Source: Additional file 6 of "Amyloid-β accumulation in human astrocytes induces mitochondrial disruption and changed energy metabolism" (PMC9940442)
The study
The authors grow human astrocytes derived from induced pluripotent stem cells, expose cultures to sonicated amyloid-beta 42 fibrils for 7 days or leave them unexposed, and examine their mitochondria and energy metabolism over time.

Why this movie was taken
It belongs to the part on whether astrocytes pass material to one another. Live astrocytes were labelled with MitoTracker Green FM, which marks mitochondria (green), shown over a grey transmitted-light image of the cells. Single panel, 20x, Nikon Biostation, 37 °C. The caption does not say whether these cells were exposed to amyloid-beta or are controls. Images were captured every 2 min; the printed clock runs from 0 h to 4 h (rounds 1 to 121 of 618) over 61 frames, so frames here appear to be about 4 min apart. Scale bar 10 µm.

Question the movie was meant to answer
Where are the labelled mitochondria in these astrocytes over time, and does any label move from one cell to another, and if so, by what route?

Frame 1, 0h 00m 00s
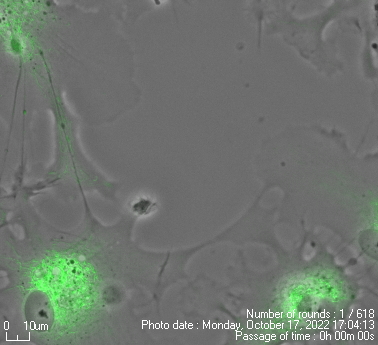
Astrocytes spread as broad, thin sheets and touch their neighbours through lamellae and long processes. Their mitochondria supply ATP, buffer calcium and form a network that motors carry along microtubules, usually dense around the nucleus and sparser toward the edge. In other work, cells have passed mitochondria through tunnelling nanotubes, thin actin-based membrane bridges, or by releasing and taking up vesicles. The movie asks whether that happens here. MitoTracker Green reports where mitochondrial mass lies, and is a poor guide to how active it is.

At the start, the lower-left astrocyte packs its mitochondria beside an oval, unlabelled nucleus, with fine filaments thinning out into the lamella. Dark round inclusions, possibly lipid droplets or lysosomes, interrupt the network. The lower-right cell holds a crescent of mitochondria around its nuclear region, while its neighbour at the edge shows only weak label.

The upper-left astrocyte is already linked toward the lower-left one: sparse mitochondria line a broad process, and a thin, straight strand runs along it to the lower cell's margin. A separate thin strand carries one small labelled spot, a candidate cargo. One frame cannot show whether these strands are open bridges, ordinary processes or retraction fibres, or whether the spot is moving.

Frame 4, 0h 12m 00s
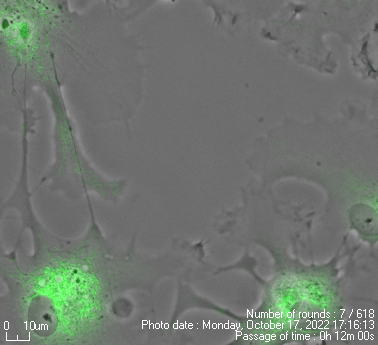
The astrocytes remodel their contacts within minutes, and one thin link now shows what it was. The outermost strand beneath the upper-left cell loses its far attachment by 4 min, shortens toward that cell and curls into a slack, bulb-tipped thread, as a tether under tension would when released. It was not a lasting bridge.

Along the neighbouring strand, the lower-left astrocyte sends up a ruffling process, which climbs roughly 15 µm between 8 and 12 min, probably by actin polymerisation using the strand as a guide. The labelled spot slides about 7 µm toward this cell by 8 min, and by 12 min the ruffling tip has climbed past it, so the spot lies beside or inside the process, smeared along it. Uptake is possible, but transfer into the cell is not shown.

The third strand still pulls the lower cell's margin into a peak, and filamentous mitochondria lie near its base without visibly crossing. Elsewhere, a large ruffle collapses and disappears, and the lamellae between the two lower cells withdraw into narrow arms. The dense perinuclear mitochondria stay put.

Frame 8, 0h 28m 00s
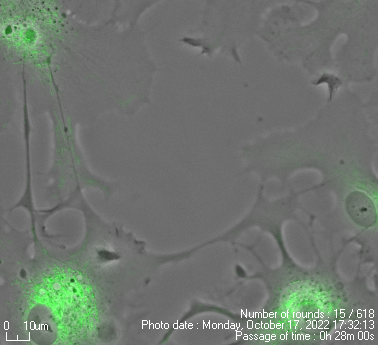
The lower-left astrocyte now spreads toward its neighbour, turning a contact by strand into a broader one. Its margin ruffles at the base of the inner strand by 20 min, and by 24 min a fan of lamella has climbed to the upper-left cell's process. By 28 min the ruffles have settled into a smooth sheet with a thin arm across to the outer process, suggesting actin-driven protrusion followed by tension. The outer process also climbs farther up its strand and thickens toward the upper cell.

The label that began as one spot stays in the front of that outer process. By 20 min it is drawn out into a string of fragments reaching toward the upper cell, while the middle of the process is nearly empty. The upper cell is therefore the likelier source, though the membrane around the fragments may now belong to the lower cell.

The lower cell's own mitochondria follow only part way: filaments line the curved margin and enter the bases of both arms, probably along microtubules. None visibly crosses at the inner contact. A small labelled patch appears far out in the upper cell's own lamella, likely redistribution within that cell.

Between the lower cells, separate ruffling edges become one taut, concave margin, largely without label.

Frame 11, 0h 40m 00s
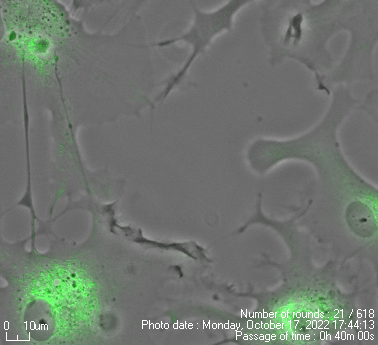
The astrocytes now pull in their thin sheets and arms faster than they exchange anything. The taut link between the two lower cells thins to a thread by 36 min and parts by 40 min. The lower-right cell's side recoils into a bulb-tipped stub, as expected when tension outlasts adhesion. The lower-left cell then ruffles along tens of micrometres of the margin it had held, probably by renewed Rac-driven actin assembly. No labelled mitochondria visibly cross before the break.

The right-hand astrocyte narrows its sheet into a blunt process with its diffuse label still inside. A cell above draws in to two tapered arms within 4 min, probably by actomyosin contraction.

Between the left-hand cells, both strands persist. By 32 min the outer one has gathered an upper swelling with labelled fragments inside, and separate filaments occupy its base beside the lower cell. Other filaments gather into a tapered tongue between the strands, close to the lower cell's arms. Both are candidate routes; the tongue's owner is unclear and overlap remains possible. The upper cell's perinuclear mitochondria shift several micrometres with its body.

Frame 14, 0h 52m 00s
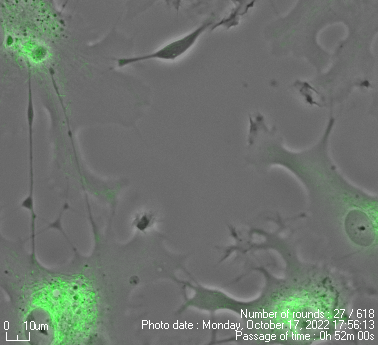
The upper-left astrocyte appears to reroute mitochondria within itself at the tongue. The tapered tongue still points toward the lower cell's arms at 44 min but retreats by 48 min, as filaments beneath the inner strand lead into a side branch beyond it. By 52 min the tongue is gone and label gathers in that branch. The tongue therefore probably belonged to the upper cell, its microtubule-guided mitochondria moving as one arm withdrew and another spread. The lower cell's arms thin to threads, weakening that route.

The outer strand looks more like a path. From 44 min a string of labelled filaments runs along it from the upper cell's edge into the upper swelling, so mitochondria probably enter it from that cell. A faint thin filament lies midway, and short filaments occupy the base beside the lower cell up to the triangular swelling. The three groups stay apart, and none is seen to cross the strand's whole length.

The lower-left cell's long ruffle breaks up and condenses into a compact knot by 52 min. Such ruffles can close into macropinosomes, though engulfment is not shown. The cell above contracts into a spindle, while the lower-right cell leaves a faintly labelled arm toward its left neighbour, a new place to watch.

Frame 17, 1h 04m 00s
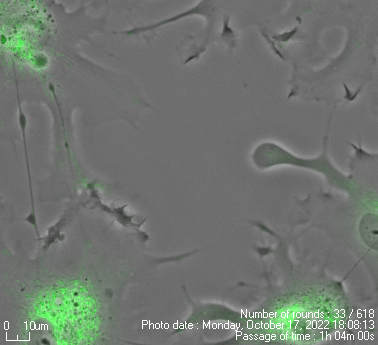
The outer strand now packs mitochondria into one carrier. Labelled pieces that trailed back toward the upper-left cell at 52 min slide about 6 µm down the strand by 56 min, and by 1h they are condensed in the upper swelling, the strand above almost empty. The strand tilts as the upper cell shifts, showing it remains mechanically attached. A faint filament stays midway, and the lower swelling holds its own label; nothing yet passes between the two swellings.

The lower-left astrocyte advances again. Ruffles appear between the strands at 56 min and fill the concave margin, and by 1h 04m, after about 20 µm of advance, probably driven by branched actin, they touch the upper cell's mitochondria-bearing branch. The branch's filaments still run back toward the upper cell, so they are that cell's own. The lower cell's mitochondria lag, with only sparse filaments in the new lamella. Its earlier knot disperses without leaving a traceable vesicle.

The right-hand astrocyte draws its ruffled process into a smooth bulb, its label still inside. A taut, unlabelled thread becomes clear between it and the lower-right cell by 1h, probably drawn out as overlapping margins part. In other work, separating cells can form nanotubes this way.

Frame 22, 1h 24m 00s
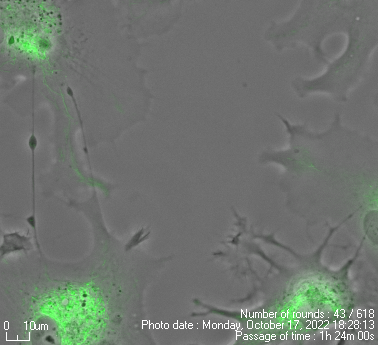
The outer strand begins to carry its packet of mitochondria toward the lower-left astrocyte. The upper swelling, with bright curled filaments visible inside it, slides about 10 µm toward that cell, mostly after 1h 12m, narrowing its gap to the lower swelling. The label moves with the swelling and the strand behind it stays empty, so this is cargo in transit rather than membrane flow alone; motor pulling, actin flow or tension could each drive it. The filaments probably came from the upper-left cell, whose side they had been joined to, but the lower cell's process had earlier climbed this strand.

The upper-left astrocyte also stocks its own branch. By 1h 24m long filaments run almost unbroken from its perinuclear network to the branch tip, as microtubule-based transport would produce. The lower-left cell's ruffles sweep away and its lamella retreats, leaving a tapered arm at that tip. Between the tip's filaments and the lower cell's own sparse ones, the arm shows no clear label, so transfer there is not seen.

The right-hand astrocyte's bulb flattens into a spreading sheet by 1h 24m, revealing label within its own cytoplasm. The lower-right astrocyte gathers up its body and leaves branched arms, two pointing toward that cell, while its mitochondria stay perinuclear.

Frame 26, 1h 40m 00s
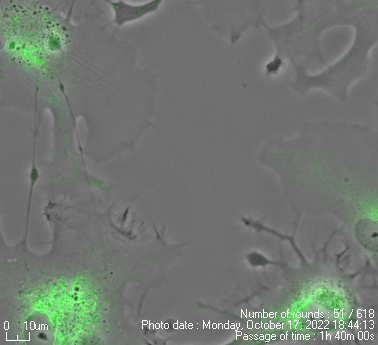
The outer strand keeps moving mitochondria toward the lower-left astrocyte. Its lower swelling merges with that cell's margin by 1h 28m, while its upper swelling slides another 14 µm or so in the same direction, slowing toward the end. The swelling's labelled filaments travel with it undiminished, and a fine labelled filament about 12–15 µm ahead of it on the strand slides along too. Several pieces of cargo therefore share one direction. They have not yet reached the lower cell, and their source, probably the upper-left cell, was not watched from the start.

The lower-left astrocyte also advances: successive ruffles, probably driven by branched actin, fill most of the bay between the strands and reach the upper cell's branch. There, the long filaments thin and break up while a shortening patch stays at the tip. Partial withdrawal of mitochondria or thinning of the branch fits better than transfer, since no label enters the new lamella.

The right-hand astrocyte spreads into a broad sheet, its label remaining within its own cytoplasm. The lower-right cell's arms condense into a bulb and a branched arm without visible mitochondria, and its taut thread is no longer distinguishable.

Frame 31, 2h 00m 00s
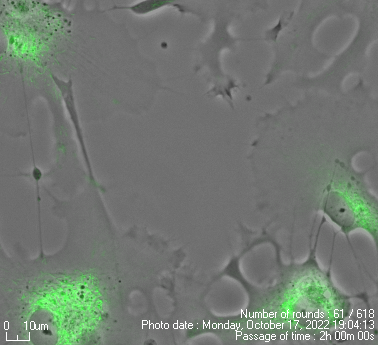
The right-hand and lower-right astrocytes now part while staying tied together. A strand reaches the right-hand cell's nuclear region by 1h 44m. From 1h 52m, gaps open as its nucleus shifts about 15 µm, drawing the remaining contacts into several taut threads. Adhesions probably hold while the cell bodies pull apart, the separation route to nanotubes suggested earlier. Mitochondria gather on the far side of that nucleus, and no distinct label crosses the threads.

On the outer strand, the mitochondria-filled swelling stops sliding and rounds up as the strand tilts. The lower-left cell's ruffles climb the strand to it at 1h 48m and fall back without taking it. By 1h 52m a small labelled bead sits about 11 µm ahead of it, probably the leading filament rounded up, and a thin, faintly labelled side arm joins the swelling to the upper cell's broad process. Transport has paused, but the cargo remains in place.

The lower-left astrocyte's ruffles sweep over the upper cell's branch tip, then climb the inner strand. By 2h, that strand is a thick, smooth process, probably because actin-driven membrane has spread along it. The labelled patch stays near the tip and shrinks, so the ruffles do not visibly carry it away.

The lower-right cell spreads leftward, then gaps open in its sheet, leaving stout arms without clear mitochondrial label.

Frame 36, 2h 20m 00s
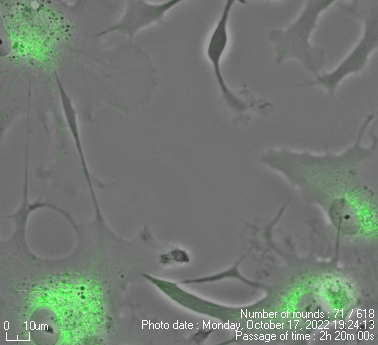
The outer strand now delivers its packet of mitochondria into the lower-left astrocyte's process. From 2h 08m that cell's ruffles climb the strand while the swelling slides about 9 µm down to meet them by 2h 12m and another 5 µm by 2h 16m, overtaking the small labelled bead ahead. By 2h 20m the swelling has lost its outline in a triangular process with a curved arm, and its curled labelled filaments lie inside that process. The label is followed all the way, so strand-borne mitochondria have entered this cell's outline. Fusion is likely, but engulfment would look similar, and some of the packet could be the lower cell's own, left from its earlier climb.

The threads between the right-hand cells prove short-lived: lamellae, probably actin-driven, refill most gaps by 2h 08m, and one strand remains distinct without visible cargo.

The lower-right astrocyte extends a stout arm toward its left neighbour and stocks it with long labelled filaments, probably along microtubules. The arm narrows to a point without visibly delivering label.

On the inner strand, the labelled branch-tip patch shrinks to faint fragments on the strand and twig. Withdrawal or defocus could explain this, and no corresponding label appears in the lower cell.

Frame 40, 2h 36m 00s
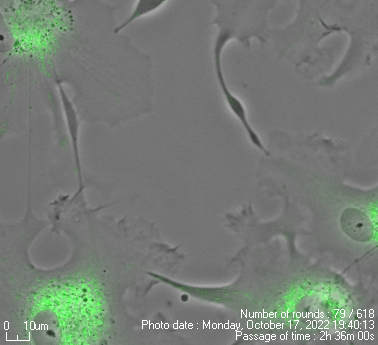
The lower-left astrocyte takes the delivered mitochondria deeper as it flattens the outer strand's triangular process into its own sheet. The cluster of curled filaments is plain in the process at 2h 24m, then moves inward as the side arms disappear by 2h 28m. By 2h 36m it lies in the lamella about 9 µm farther in than at 2h 20m, looser and fainter, probably as it spreads out. The strand above is now a thin thread with one tiny labelled bead near the upper cell.

This cell's ruffles, probably driven by branched actin, sweep between the strands and surround the inner strand's shortened lower end. That strand keeps its swelling but narrows abruptly near the upper cell. Mitochondria still mark the branch beside it, favouring redistribution over their loss to the lower cell.

The same astrocyte spreads rightward and, by 2h 36m, ruffles close to the tip of the lower-right cell's mitochondria-bearing arm, where transfer is worth watching. Label stays mostly toward that arm's base. Its thin, faintly labelled side branch collapses into ruffling lamella.

The right-hand nucleus shifts past its beaded, unlabelled thread, which tilts as its far end moves beyond the nucleus. The spindle cell above briefly touches this astrocyte near 2h 28m, then separates without visible exchange.

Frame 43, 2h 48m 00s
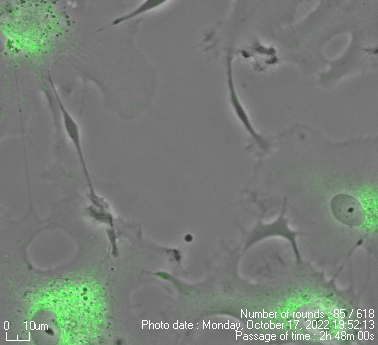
The lower-right astrocyte reshapes its leftward arm until mitochondria collect in a distinct labelled swelling near the tip, the best candidate cargo on this side so far. The swelling forms by 2h 44m as the arm behind it flattens into lamella, so membrane withdrawal around trapped mitochondria fits as well as delivery. The lower-left cell's ruffles form a continuous band reaching this tip at 2h 40m, then break up, mostly condensing at the inner strand's base. The swelling stays attached by a narrow neck, so transfer remains unshown. A drifting dark sphere nearby carries no visible label.

Between the right-hand cells, gaps open again, leaving a star-shaped bridge by 2h 44m, probably sculpted by tension between adhesions. It holds faint label near its centre, but its owner is unclear and no mitochondria visibly cross. The beaded thread develops a larger, unlabelled bulb beside the right-hand cell, whose sheet advances to meet the spindle cell's splaying tip without visible exchange.

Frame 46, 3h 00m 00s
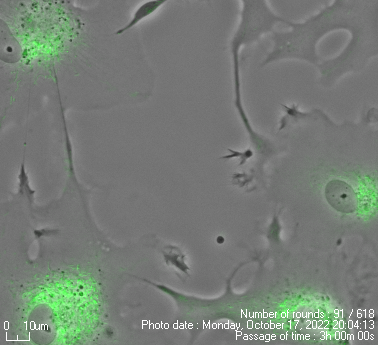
The lower-left astrocyte climbs both strands again, and the outer one now carries a second labelled cargo. The small bead that had sat near the upper cell slides about 14 µm down it, speeding up over the interval, while the lower cell sends up a ruffling spike, probably actin-driven, that stops about 8 µm short of it by 3h. Motor transport or flow of the strand's membrane could both explain this; the label could be a mitochondrial fragment, and contact is not yet shown. The earlier cluster still shows faintly in the lower cell's lamella.

On the inner strand, the swelling slides roughly 10 µm and flattens as a ruffling peak rises at 2h 52m, then settles into a smooth margin around the strand's base. Faint label lies at this junction, but it was already nearby, so overlap remains possible.

The lower-right cell's labelled swelling stretches back into a tapered arm, favouring redistribution over delivery. The star-shaped bridge collapses into a faintly labelled spindle, leaving a thin curved arm below. The upper "spindle cell" now looks like a taut process joining the broad cell above to the right-hand astrocyte's sheet.

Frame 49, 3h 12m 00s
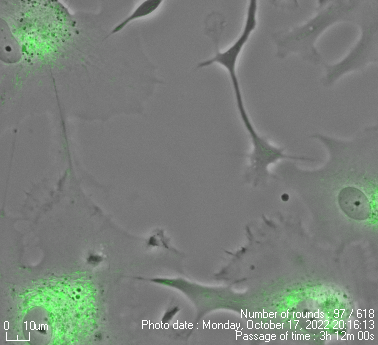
The outer strand makes a second delivery to the lower-left astrocyte. Its labelled bead moves steadily at about 10–12 µm per 4 min: at 3h 04m it sits just at the top of the lower cell's shrunken spike, at 3h 08m it is in the conical base of the strand beside a second labelled fragment, and by 3h 12m the label lies at that cell's margin. The regular steps make this one path. The second fragment may be the lower cell's own, so only part of the final label need be delivered. An unlabelled bead then slides about 10 µm per 4 min the same way, so the strand probably moves membrane or other cargo too.

The inner strand's swelling thins away as ruffles gather at its base. A larger ruffle beside it breaks up, possibly partly into macropinosomes.

The lower-right astrocyte draws in the labelled spindle from 3h 04m, and by 3h 12m a faint patch lies in its advancing lamella. The spindle was therefore probably its own, favouring redistribution over transfer, though it had also touched the right-hand cell. The upper process ends in its own labelled foot as the right-hand sheet withdraws, so the earlier "joining" was probably contact or overlap.

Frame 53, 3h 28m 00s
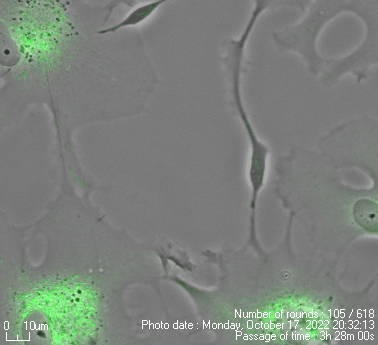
The process from the broad cell above now becomes tied to the lower-right astrocyte, a new candidate route. Its labelled foot loses its side arm and reaches toward that cell's ruffling lamella at 3h 20m. By 3h 24m a forked strand joins them, tightening into a straight link about 15 µm long by 3h 28m. Retreating lamella probably drew the strand out from adhered membranes. Filamentous mitochondria gather in the foot's spindle, and a faintly labelled bead sits at its neck, shifting only about 2 µm toward the strand. It does not enter the lower-right cell, whose own faint lamellar patch shifts and fades. A separate unlabelled strand also remains as its sheet parts from the right-hand cell.

The outer strand's unlabelled bead slides down about 20 µm by 3h 16m, while the label delivered earlier lies inside the lower-left cell's margin as a short filament. Strand and bead then vanish from view. On the inner strand, label lines the side arm down to its junction, and a short filament inside the lower cell's sheet appears to advance about 14 µm toward it, so the lower cell sends its own mitochondria there too.

The lower-right astrocyte's leftward arm retracts 10–15 µm with its label inside, arguing against delivery there.

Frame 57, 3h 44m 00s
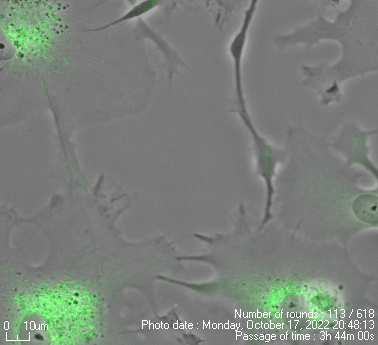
The process from the broad cell above replaces its thin link to the lower-right astrocyte with a thicker arm, so this candidate route widens. Its neck bead slides only about 3 µm by 3h 32m and blurs into the strand. A faint labelled fleck lies at the strand's foot at 3h 32m and 3h 36m, and by 3h 40m one lies 2–3 µm away inside the lower cell's sheet. That could be a small entry, but this cell already had faint flecks of its own nearby. By 3h 40m the foot reaches down as a stout arm, and by 3h 44m this narrows to a scalloped, faintly labelled point at the lower cell's margin, perhaps as actomyosin contracts it. Most mitochondria stay in the swelling above, which flattens beside the right-hand cell's sheet.

The lower-right astrocyte's lamella refills the gap around the unlabelled strand, favouring another short-lived tether. Its own mitochondria surround its nucleus and reach the base of its leftward arm, leaving the tip nearly empty.

The lower-left astrocyte ruffles up around the inner strand's base. Label stays dense on the side arm, and small fragments now dot the strand and the lower sheet on both sides of the junction. They do not form a path that can be followed. The upper spindle gains a faint, unlabelled branching process beside it.

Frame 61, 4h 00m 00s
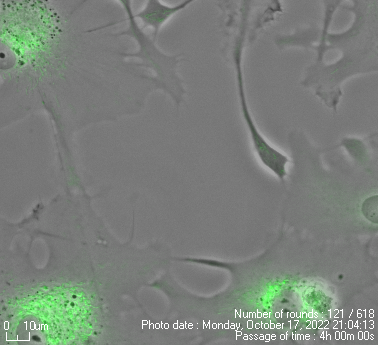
The process from the broad cell above ends its approach to the lower-right astrocyte by recoiling with its mitochondria. Its arm thins from 3h 48m and its foot fans out by 3h 56m, then contracts within 4 min into a wedge about 20 µm above the old contact, probably by actomyosin. Labelled filaments stay in the wedge. A faint, unlabelled thread still links it to a peak in the lower cell's margin, so a tether, perhaps a nanotube, outlasts the arm.

The lower-left astrocyte's ruffle condenses at 3h 48m, splits into two knots and disperses, leaving tiny phase-bright bodies without visible label, which resemble ones seen in that sheet before. The inner strand's main label stops at the junction, with only scattered small fragments in the lower sheet beyond it.

The lower-right cell's mitochondria-bearing arm flattens into lamella beside its left neighbour; the faint label left there is probably its own.

Across 4 h, astrocytes repeatedly make and break contacts while mostly moving their own mitochondria. The outer strand is the exception: a labelled packet and later a small bead could be followed along it into the lower-left cell. The upper-left cell is the probable donor, but its ownership of the packet and the membrane step itself are not proven.

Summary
Astrocytes keep most mitochondria around the nucleus and send filaments into selected arms, probably along microtubules, while actin-rich edges ruffle ahead largely unlabelled. Contacts form when lamellae spread onto a neighbour or when adherent margins pull apart into strands, and they end when tension thins and releases them. The lower two cells' link parted by 40 min, and the lower-left astrocyte repeatedly ruffled up toward the upper-left cell. On the outer strand between these two, labelled filaments condensed into a swelling by 1h, slid toward the lower-left cell and entered its process by 2h 20m; a small labelled bead followed by 3h 12m. The upper-left cell lined its own branch with mitochondria by 1h 24m. The lower-right astrocyte filled a leftward arm with mitochondria from about 2h 20m, later flattening or retracting it. A process from the cell above linked to this astrocyte at 3h 24m, thickened, then recoiled with its mitochondria by 4h, leaving an unlabelled thread.

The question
The movie answers most of this. Mitochondria lie densely around nuclei throughout, with sparser filaments in arms and branches (0h, 1h 24m, 2h 20m, 4h). Label does move between the left-hand cells, by a thin strand joining them. The labelled packet travelled about 40 µm between 1h 04m and 2h 20m, and its curled filaments then sat inside the lower-left cell, moving deeper by 2h 36m and fading over the following half hour. The bead covered about 10–12 µm per 4 min from 3h and reached the same cell's margin by 3h 12m. The donor is probably the upper-left cell, because fragments trailed back to it at 44–52 min, but the lower cell's process had climbed this strand at 8–28 min and could have left some of the label. The movie does not show whether the strand was open-ended or its contents were engulfed. Nanotube transfer of another cargo, aggregated alpha-synuclein, is reported between human astrocytes (PMC5719970). The inner strand and the right-hand contacts show no path that can be followed.

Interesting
First, bodies on the outer strand slid mainly toward the lower-left cell, in several episodes between 1h 12m and 3h 16m, with and without mitochondria. This could be motor transport, actin flow or membrane flow under tension. I am confident of the direction, unsure of the mechanism; faster imaging with different mitochondrial labels in each cell, plus actin or microtubule inhibitors, would test it.

Second, the lower-left cell's ruffles climbed the strand just as each labelled cargo came down, at 2h 08m–2h 12m and at 3h. The cell might reach for cargo and draw it in, or strand tension might trigger both. The coincidence is clear but seen only twice; a membrane marker and local Rac or PI3K inhibition would test it.

Third, the right-hand astrocyte's mitochondria gathered on one side of its nucleus at 2h and 3h, while the nucleus shifted back and forth by roughly 15 µm. This could reflect centrosome-based polarity. The asymmetry is clear, its cause is a guess; live centrosome and microtubule labels, with dynein inhibition, would test it.

